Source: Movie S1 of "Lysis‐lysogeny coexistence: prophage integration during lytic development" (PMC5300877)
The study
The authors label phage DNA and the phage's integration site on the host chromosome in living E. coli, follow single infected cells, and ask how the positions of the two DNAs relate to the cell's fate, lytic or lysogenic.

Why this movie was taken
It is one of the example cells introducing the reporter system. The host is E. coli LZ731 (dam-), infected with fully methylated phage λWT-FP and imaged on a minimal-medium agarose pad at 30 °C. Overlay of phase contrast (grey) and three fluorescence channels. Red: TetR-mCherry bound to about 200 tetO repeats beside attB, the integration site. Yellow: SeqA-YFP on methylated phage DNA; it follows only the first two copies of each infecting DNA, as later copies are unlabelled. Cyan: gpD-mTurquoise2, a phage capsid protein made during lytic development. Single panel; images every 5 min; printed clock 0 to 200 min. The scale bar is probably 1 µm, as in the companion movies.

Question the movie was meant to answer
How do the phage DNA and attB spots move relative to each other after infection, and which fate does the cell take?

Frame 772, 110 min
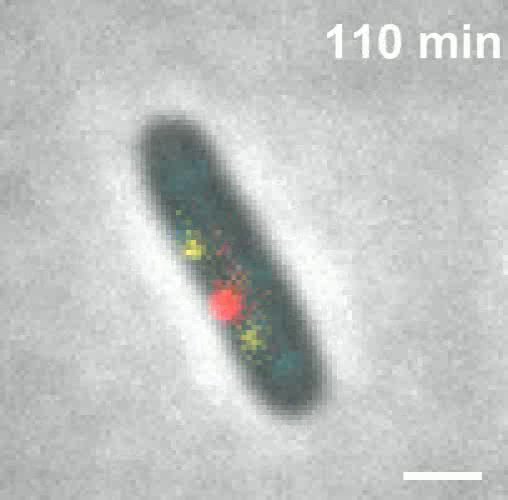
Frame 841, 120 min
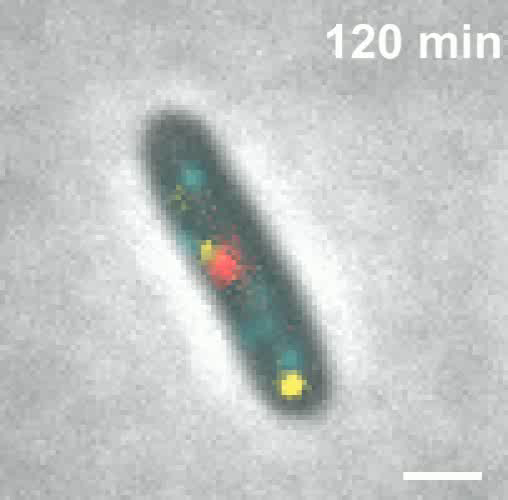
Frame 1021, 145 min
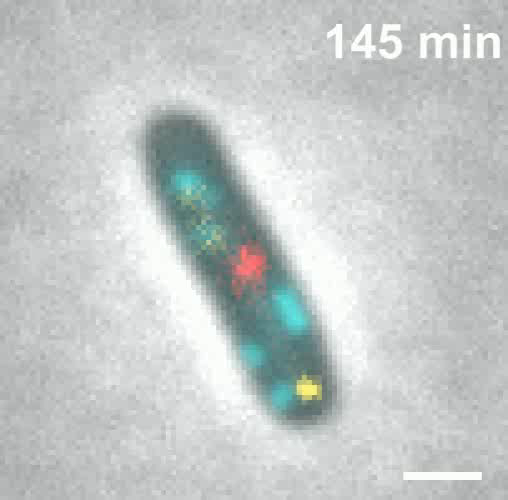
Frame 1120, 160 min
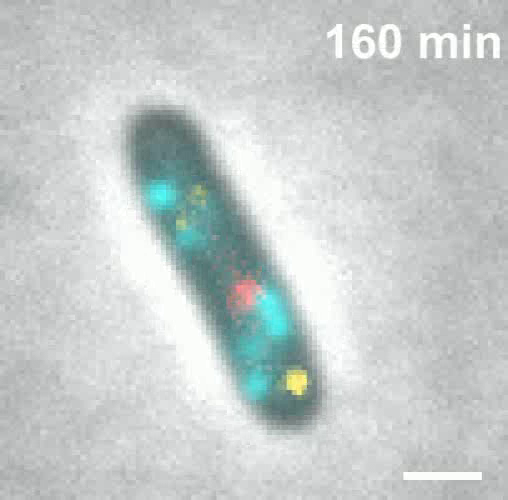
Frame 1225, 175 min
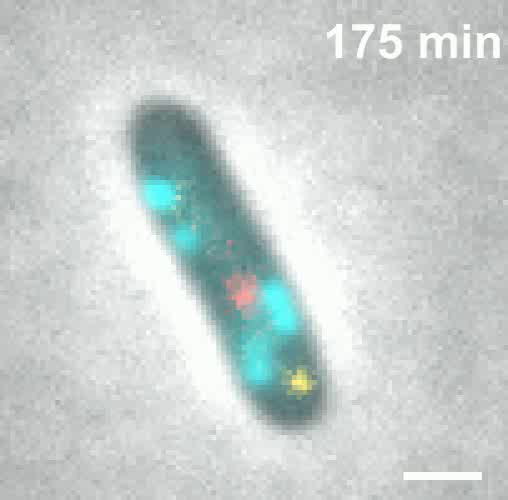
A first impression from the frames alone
The two labelled phage DNAs diverge: one stays compact and bright, the other becomes persistently dim and spread out as capsid protein accumulates. Seen: until about 100 min the two SeqA-YFP foci are usually similar compact spots. Both turn dim or grainy at 105-110 min, when gpD-mTurquoise2 becomes clear. The polar one then recovers and is mostly compact until 175 min, with a brief dimming at 150 min. The other is nearly lost at 125 min, then appears as dim patches spread over several tenths of a micrometre at 130-165 min, gathers briefly at 170 min and almost disappears at 175 min. The notes blame defocus or motion, but about 50 min of one-sided dimming is long for focal drift. Sister hemimethylated copies should bind similar amounts of SeqA, so a real difference would be informative. Inferred options: that copy is decondensed by heavy transcription or replication, is a rolling-circle template, or is losing SeqA through packaging or processing; the polar copy may be inactive. Bleaching alone should affect both.

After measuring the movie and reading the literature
One of two labelled viral DNAs fades late
In one bacterium being killed by phage lambda, one of two labelled viral DNA copies looked fainter than its sister in all 11 images of the last 50 minutes before lysis, but it almost recovered once and a single-plane movie of one cell cannot show whether that copy changed or merely left focus.

What cannot be tested comes first. This is one cell, one focal plane and a processed overlay; no companion movie has two sister foci late in a lytic cell. Cause therefore stays open, and one late measurement went against a lasting change.

A lambda DNA entering this host carries methyl marks on both strands. After one replication each daughter keeps one marked strand, so two SeqA-YFP dots should look alike. At 75-105 min they do: medians 49 and 55, same peak. Both weaken at 110 min, and at 115 min the copy near the attB-side pole is the weaker. From 120 min this turns round. At 125-175 min the far copy is fainter in 11 of 11 images, with a median ratio of 0.19, yet above an empty-cell control in 11 of 11. It is wider than its sister in only 7 of 11. At 170 min it is compact again and reaches about 80% of the polar signal, then fades by 175 min. So the first reader's dimness is confirmed, the spreading partly, and the state is reversible.

Yellow clips when bright, and no diffuse SeqA-YFP is displayed in the cell, so the ratio is not a molecule count. A capsid spot beside the faint copy stayed compact, which rules out whole-field focus loss but not that one copy sitting higher or lower. The Methods describe imaging at the focal plane.

The companions do not repeat it, 0 of 3. Two lytic cells show a single late focus that weakens but stays compact. The lysogenic movie shows a bright focus breaking into dim specks with no capsid signal, and bright beside dim foci at 70 min. Patchy SeqA light therefore does not need late lytic development. Capsid foci form in both halves of the cell, so the polar copy's surroundings are not silent.

I put a copy partly out of plane or blurred by motion first (about 45%), with reversible loosening of the SeqA cluster close behind (about 40%). Permanent loss through packaging or strand displacement is unlikely given the recovery.

The source paper prints this cell in Figure 1B, with the faint patch visible at 140 and 160 min, and does not comment on it; Figures 2-4 do not address it. The nearest paper opened, PMC7393140, shows unequal phage compartments within one cell. What is left as new is a description from one cell. The 2015 labelling paper remained unread. Raw YFP z-stacks of many two-focus lytic cells would decide.

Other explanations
1. Reversible loosening or fragmentation of the SeqA cluster on that copy (about 40%). For: lobes at 150-160 min; wider in 7 of 11; S2 shows a focus breaking into specks. Against: not wider in 4 of 11; compact at 170 min; S2 shows late lytic activity is not required; no raw intensity.
2. One-sided permanent loss of labelled DNA or SeqA by packaging, processing or strand displacement (about 5%). For: low signal. Against: above the empty-cell control in 11 of 11 and 80% of the sister at 170 min; no mutant.
3. Bleaching alone (about 2%): does not explain one-sided dimming or recovery. It may contribute to the declines in S3 and S4.
4. Cyan overlay or scaling as the whole cause (about 5%): the difference persists in the red plane, though the floor exaggerates it.
5. Identity swap at 115-120 min (about 3%): would change which copy dims, not the asymmetry.
Polar copy inactive: not supported, since gpD foci form beside it too.

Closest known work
PMC7393140 (opened): nearest. SeqA-labelled initial phage DNAs, DnaB, replicated DNA and gpD form separate compartments in one cell, with unequal DNA and lytic reporter levels between compartments (shown in induced lysogens). Same: phage DNAs in one cell can develop unequally. Differs: passages read do not compare SeqA brightness or compactness of two sister copies. Left as new: only the one-cell description of a reversible late sister difference, cause untested.
PMC5303824 (opened): same label principle; foci split before lytic signal, 12% (11/91) of lytic cells show non-separating foci, and the DNA label was imaged at two planes. It counts focus division, not late dimming.
Shao et al. 2015 Biophys J, the labelling paper: not returned by search, not opened; the main gap.

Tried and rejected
Tight onset with gpD: rejected; gpD already rises at 100-115 min while the far copy is the compact one at 115 min. Tilt test by anticorrelation: -0.37 (p 0.24, a check, poor segmentation), -0.06 (one failed image), -0.39 (p 0.23); inconclusive. Persistent spreading: narrowed to 7 of 11. Integrated SeqA loss: not measurable because of clipping and the apparent display floor. My first preference, cluster loosening over defocus, was reversed after a check showed recovery at 170 min. A check focus boxes discarded.

